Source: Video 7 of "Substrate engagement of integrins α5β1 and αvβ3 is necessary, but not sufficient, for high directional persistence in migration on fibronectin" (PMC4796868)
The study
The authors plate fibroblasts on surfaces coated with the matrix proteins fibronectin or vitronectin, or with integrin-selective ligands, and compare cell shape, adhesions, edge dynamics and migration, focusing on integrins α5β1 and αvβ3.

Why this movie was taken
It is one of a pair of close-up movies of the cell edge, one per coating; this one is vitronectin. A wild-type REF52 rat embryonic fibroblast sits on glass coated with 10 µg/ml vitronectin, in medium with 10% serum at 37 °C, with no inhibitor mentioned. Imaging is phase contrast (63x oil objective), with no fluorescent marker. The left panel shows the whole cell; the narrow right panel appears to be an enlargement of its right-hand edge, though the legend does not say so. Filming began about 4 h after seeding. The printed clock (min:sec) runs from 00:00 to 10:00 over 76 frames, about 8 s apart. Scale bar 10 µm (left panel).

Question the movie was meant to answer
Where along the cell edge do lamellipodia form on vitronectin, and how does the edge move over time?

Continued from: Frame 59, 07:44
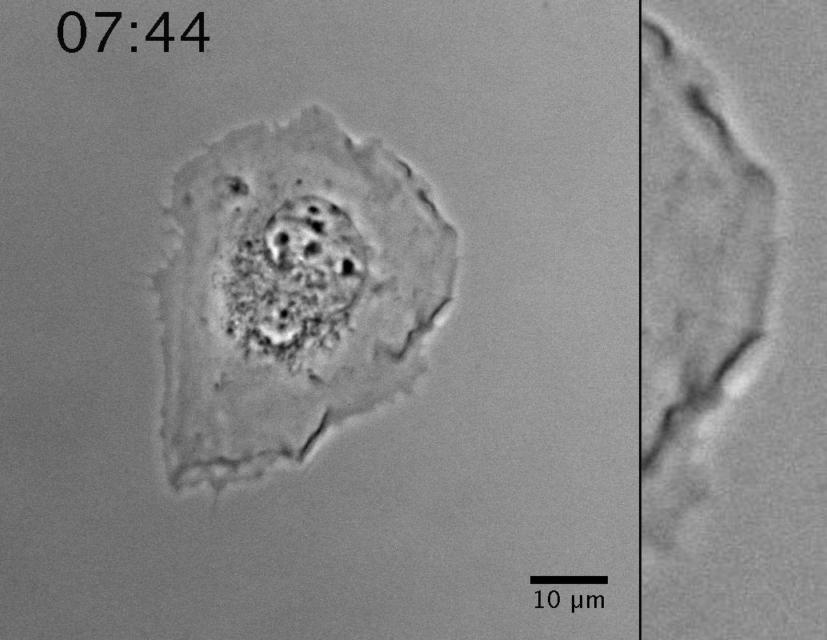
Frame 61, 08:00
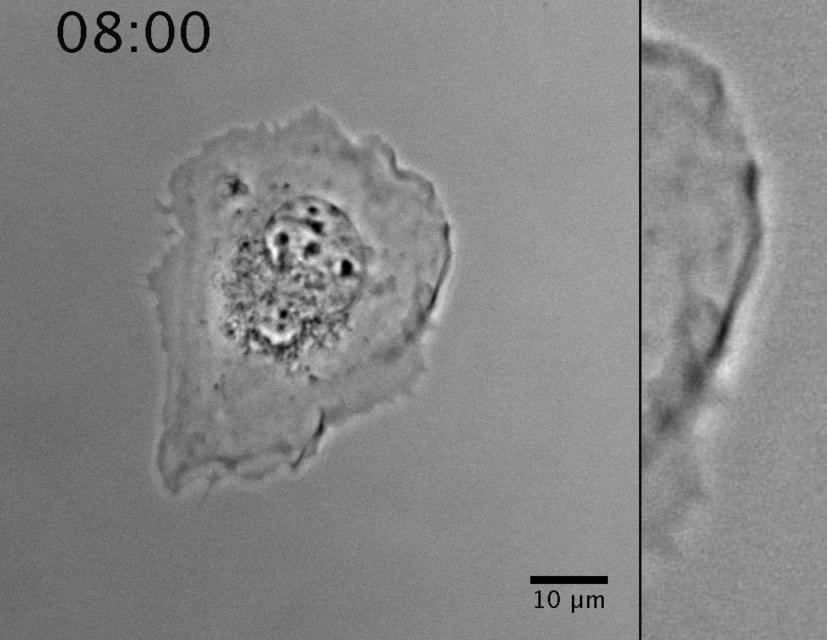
The cell has moved its folding around the side flank: as the upper patch re-extends, the stretch below it lifts. The upper flank's fold remnants largely faded by 07:52, and flat sheet advanced by about 1 µm into a rounded lobe, which by 08:00 has a small dark-edged notch above it. The side corner was already darkening at 07:52. Within the next 8 s, the nearly straight margin between the two side corners became a ridge over 10 µm long, continuous with the lower fold. The edge drew in by about 1 µm, and by nearly 2 µm where the lower corner was erased. Probably lifting spread from the existing fold at one end and the darkening corner at the other. Any adhesion at the lower corner was therefore brief, whereas the side corner moved in by only about 0.5 µm. The fold's lower end is blurring, as collapsing ruffles did earlier.

On the lower margin, the last sharp segment is splitting as a thin lip emerges beyond it. The opposite flank bulges out again by about 1 µm beside the rear corner, whose tip stays put. Farther up that flank, flat sheet keeps filling in among the spikes and has re-made a pointed corner, still without folding.

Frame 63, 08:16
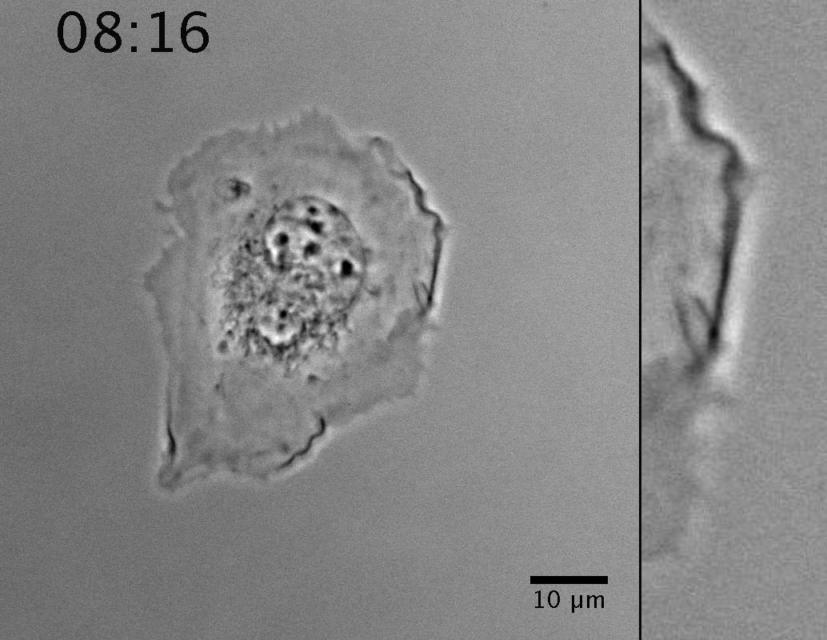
The cell is now folding almost its whole side flank, as the newly re-extended upper lobe lifts within about 16 s. By 08:08 a ridge had darkened from the notch above that lobe, while a paler stretch still separated it from the ridge below. By 08:16 the two form one kinked fold, nearly 20 µm long. The margin drew in by about 1.5–2 µm at the lobe and 1–1.5 µm below the side corner, which moved less. This pattern fits weakly held lamellipodium lifting on either side of a more adhesive point, so the side corner may be anchored. The fold's blurred lower end faded into flat sheet, leaving fine oblique folds inside the flank.

The flank bulge beside the rear corner was again brief: it darkened by 08:08 and is a sharp inward-drawn ridge by 08:16, with the tip slightly blunted. Farther up that flank the opposite happens: two flat sheets advance among the spikes, leaving a V-shaped notch between them. On the lower margin, the splitting segment re-formed as one wavy ridge, so that thin lip did not establish itself.

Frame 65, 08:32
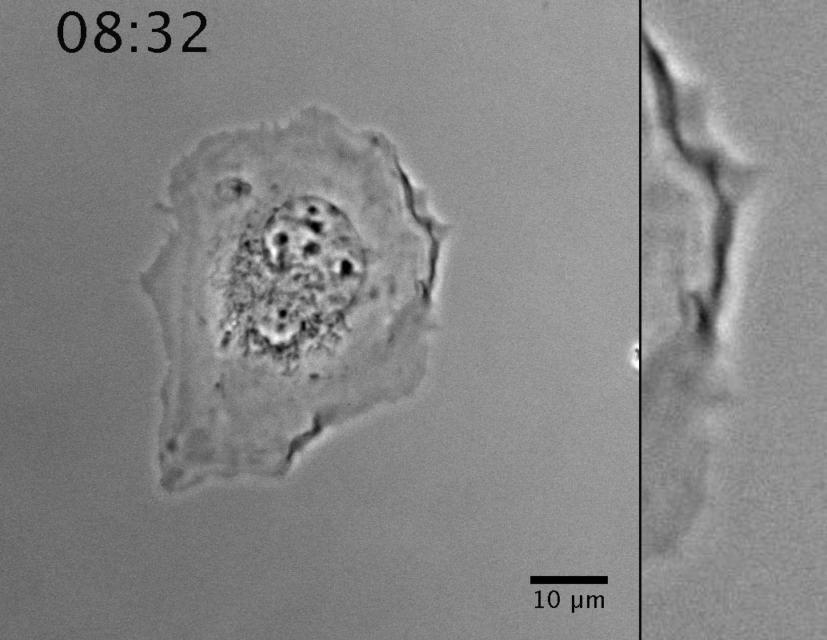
The cell is opening a gap between the upper half of its long side fold and the margin by two movements at once: the ridge travels inward by about 1 µm while flat lamellipodium extends outside it. The new lip, visible by 08:24, is roughly 2 µm wide by 08:32. Here, unlike the first ruffle, the fold itself clearly moves, probably carried by retrograde flow as assembly restarts at the membrane. The ridge itself remains sharp.

The side corner keeps its position as a small flat point beyond the ridge, which supports the anchoring suggested at 08:16, though local protrusion could also maintain it. Below it, the fold still lies on the margin, drawing in by only about 0.5 µm, and the oblique folds at its lower end gather into a compact dark tuft.

Beside the rear corner, the flank fold collapsed within 8 s to a spot as flat sheet re-extended by up to about 1 µm. On the lower margin, the remaining fold draws in slightly, while sheet filling out at its end nearest the rear corner makes a sharp new corner.

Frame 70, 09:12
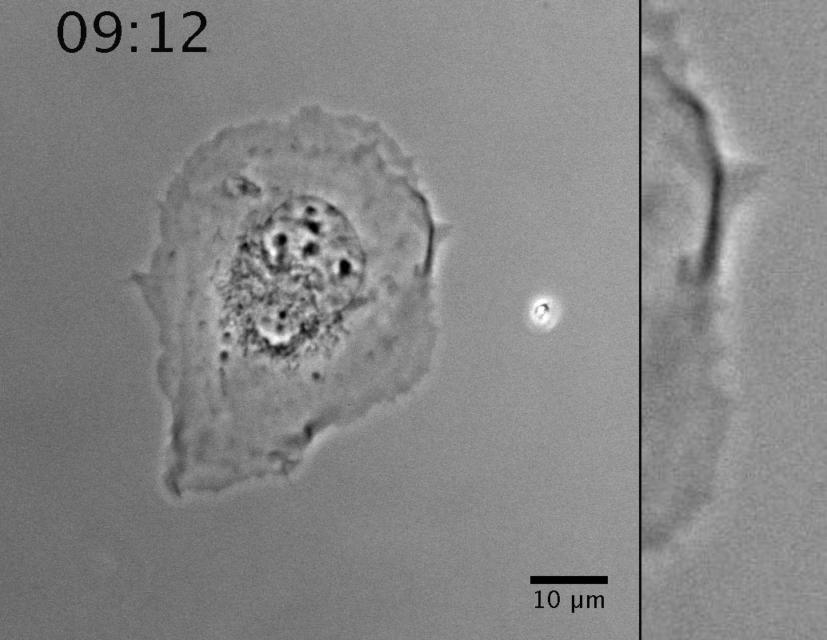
The cell is re-extending flat sheet around much of its edge, leaving one shorter fold on the side flank. The lip outside that fold's upper half was gone by 08:40, and the ridge straightened and then bowed outward by 08:56, probably because the lip itself lifted. From 08:56 the ridge lost its upper end to scalloped lamellipodium, 1–2 µm further out, and its lower end faded as the sheet below advanced by up to about 1 µm. It is now about 10 µm long, down from nearly 20. The flat point still projects beyond it, consistent with a lasting anchor.

The opposite flank is gaining ground most steadily. Its V-shaped notch has filled and the sheet has overrun most of the fine spikes, leaving the corner as a thin spike; this shoulder is now nearly 3 µm beyond its 05:20 outline and carries no long fold. The spikes may offer ready-made adhesions: in REF52 cells on fibronectin, β3-integrin adhesions along filopodia lengthen as lamellipodium overruns them (PMC4167701). The lower margin's fold has shrunk to remnants. The rear corner narrows: a dark fold runs along its flank, which drew in by over 1 µm, and the tip shifted with it, so any anchor there is yielding.

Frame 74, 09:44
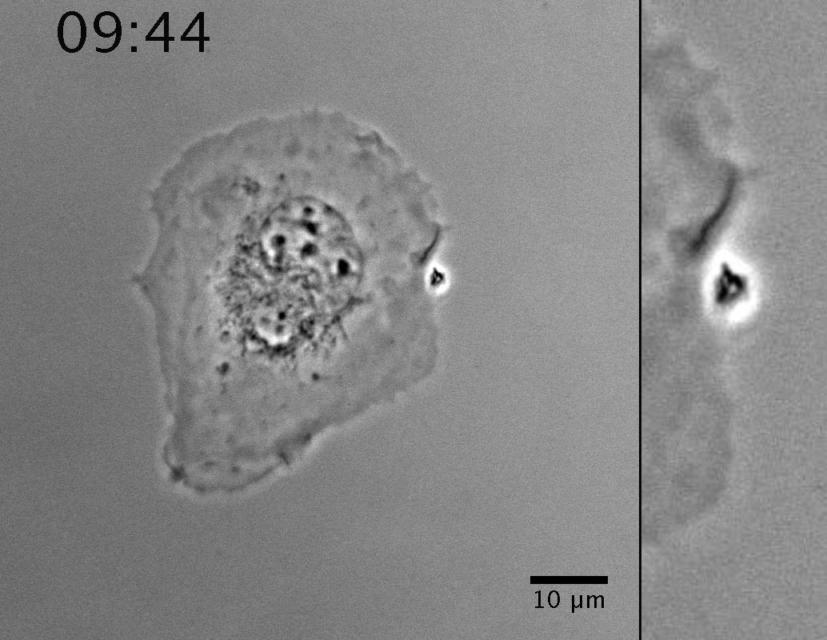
The cell is clearing its last long folds and rounding out its edge. The side ridge lost its upper half by 09:20 as scalloped lamellipodium filled out above it, and it has shrunk from about 10 to 5 µm. Its upper end stays beside the flat point while its lower end swings inward by roughly 1 µm, consistent with rearward flow carrying loose sheet around a better-held site. The point itself barely moves and is nearly absorbed by the advancing margin, so it could be a lasting anchor. A drifting particle hides the margin just below by 09:44.

The opposite shoulder advanced by roughly another 0.5 µm, so its gain has now built up over several minutes, unlike the side patches. This may mean that assembly and adhesion are better matched there.

At the rear corner, the flank fold gathered into a dark spot at the tip by 09:20–09:28. Flat sheet then extended around it, rounding the corner, so the narrowing noted at 09:12 was another transient fold rather than the start of lasting retraction. The lower notch also filled to a straighter margin, probably through renewed branched-actin assembly. A short new fold on the top shoulder shows the cycle continuing.

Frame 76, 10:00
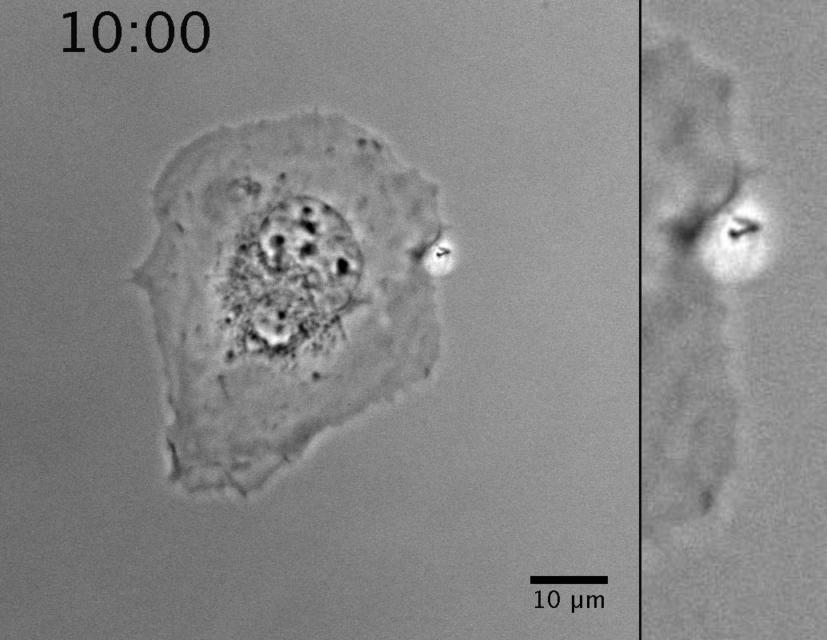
The cell ends the movie still folding and re-extending its edge in patches. The last side ridge shortened from about 5 to 3–4 µm as its lower end drew up and inward by roughly 1 µm into a dark tuft, probably collapsing actin carried by rearward flow. The flat point at its upper end kept its place, further supporting an anchor there, although the drifting particle's halo hides part of the margin below. The top shoulder's fold had broken into dark dots by 09:52, as earlier ruffles did.

The rear corner's rounding at 09:44 was brief: the tip darkened by 09:52, and by 10:00 a sharp fold lines its flank. The neighbouring lower margin has put out a new point by about 1 µm, with fine creases behind it. A small dark fold also marks the lower side corner.

Across these ten minutes, lamellipodia have formed at many sites, and the side, lower and top patches mostly lifted or withdrew within a minute or so. The exception is the spiky shoulder opposite, where flat sheet has advanced by about 3 µm since 05:20 at roughly 0.7 µm/min and has largely kept its ground. Differences in how well new sheet is secured could explain both behaviours, but adhesions are not visible.

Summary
This fibroblast repeatedly extends thin lamellipodia, loses them to ruffles and re-extends them, with little net travel. Branched-actin assembly probably pushes each sheet out. Where adhesion is weak, retrograde flow and tension seem to lift and fold it, and assembly then restarts at the membrane beyond. Neither actin nor adhesions are visible, so this mechanism is inferred.

The first strong side ruffle stood by 01:04 and was only a dark spot inside a new lobe by 02:08. Another collapsed around 03:44–04:00. Folds later became longer: over 20 µm on the lower margin at 04:48, and nearly 20 µm along the side flank at 08:16. Both broke up as flat sheet extended past them. From about 05:30 the spiky shoulder opposite the active side flank behaved differently, advancing about 3 µm by 10:00, without a long fold, as its sheet overran the spikes. By then the rear corner was close to its starting position, the lower margin had retreated by about 3 µm, and the outline's centre had shifted about 1 µm toward the advancing shoulder.

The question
The movie answers this clearly for this cell, but only partly for vitronectin. Lamellipodia form at many separate sites around the edge, most vigorously on the side flank, lower margin, rear corner and top. Patches there typically advance 1–3 µm, then fold or retract, mostly within about a minute. Frames at 05:04–05:44 show neighbours swapping phases; 04:48, 08:16 and 10:00 show long folds forming and clearing. The opposite shoulder is the exception: it drew in slightly until 05:20, then advanced at roughly 0.7 µm/min (06:32, 08:16, 09:12, 10:00). No broad front dominates, but one sector does hold new ground. In the paired fibronectin movie, the cell shows few and short dark edge folds, totalling roughly a tenth of the length seen here. That fits a coating effect, but it is one cell each, in separate recordings with serum, so it cannot show that vitronectin or αvβ3 is the cause.

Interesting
1. Folding recurs on the lower margin at about 04:40, 05:52 and 06:48, and it can spread sideways (07:12–07:20, 08:08–08:16). The edge may be an excitable actin system coupled by tension. Confidence is moderate for recurrence, low for true periodicity. Edge kymographs from longer movies, with Arp2/3 or myosin II inhibition, would test this.

2. A flat point on the side flank holds while the sheet beside it folds, and the shrinking ridge swings around it (08:16–10:00). It could be a longer-lived adhesion, though local protrusion could also maintain it. On the opposite shoulder, sheet that overran the spikes also held; in REF52 cells on fibronectin, β3-integrin adhesions along filopodia lengthen as lamellipodium overruns them (PMC4167701). Confidence is moderate for the holding, low for the cause. Paxillin imaging with TIRF or interference reflection would test this.

3. The nucleus shifts about 2 µm, mainly toward the advancing shoulder's flank and partly toward the rear corner. The rear corner and the pointed corner on the spiky flank end close to where they began, which argues against stage drift. The granular body in the lamella wanders by more than 1 µm and breaks up, so it is no fixed reference. With the shoulder advancing and the lower margin retreating, the cell may be starting to shift its mass. Confidence is moderate for the shift, low for the cause. Longer tracking with LINC-complex disruption or myosin inhibition would test it.

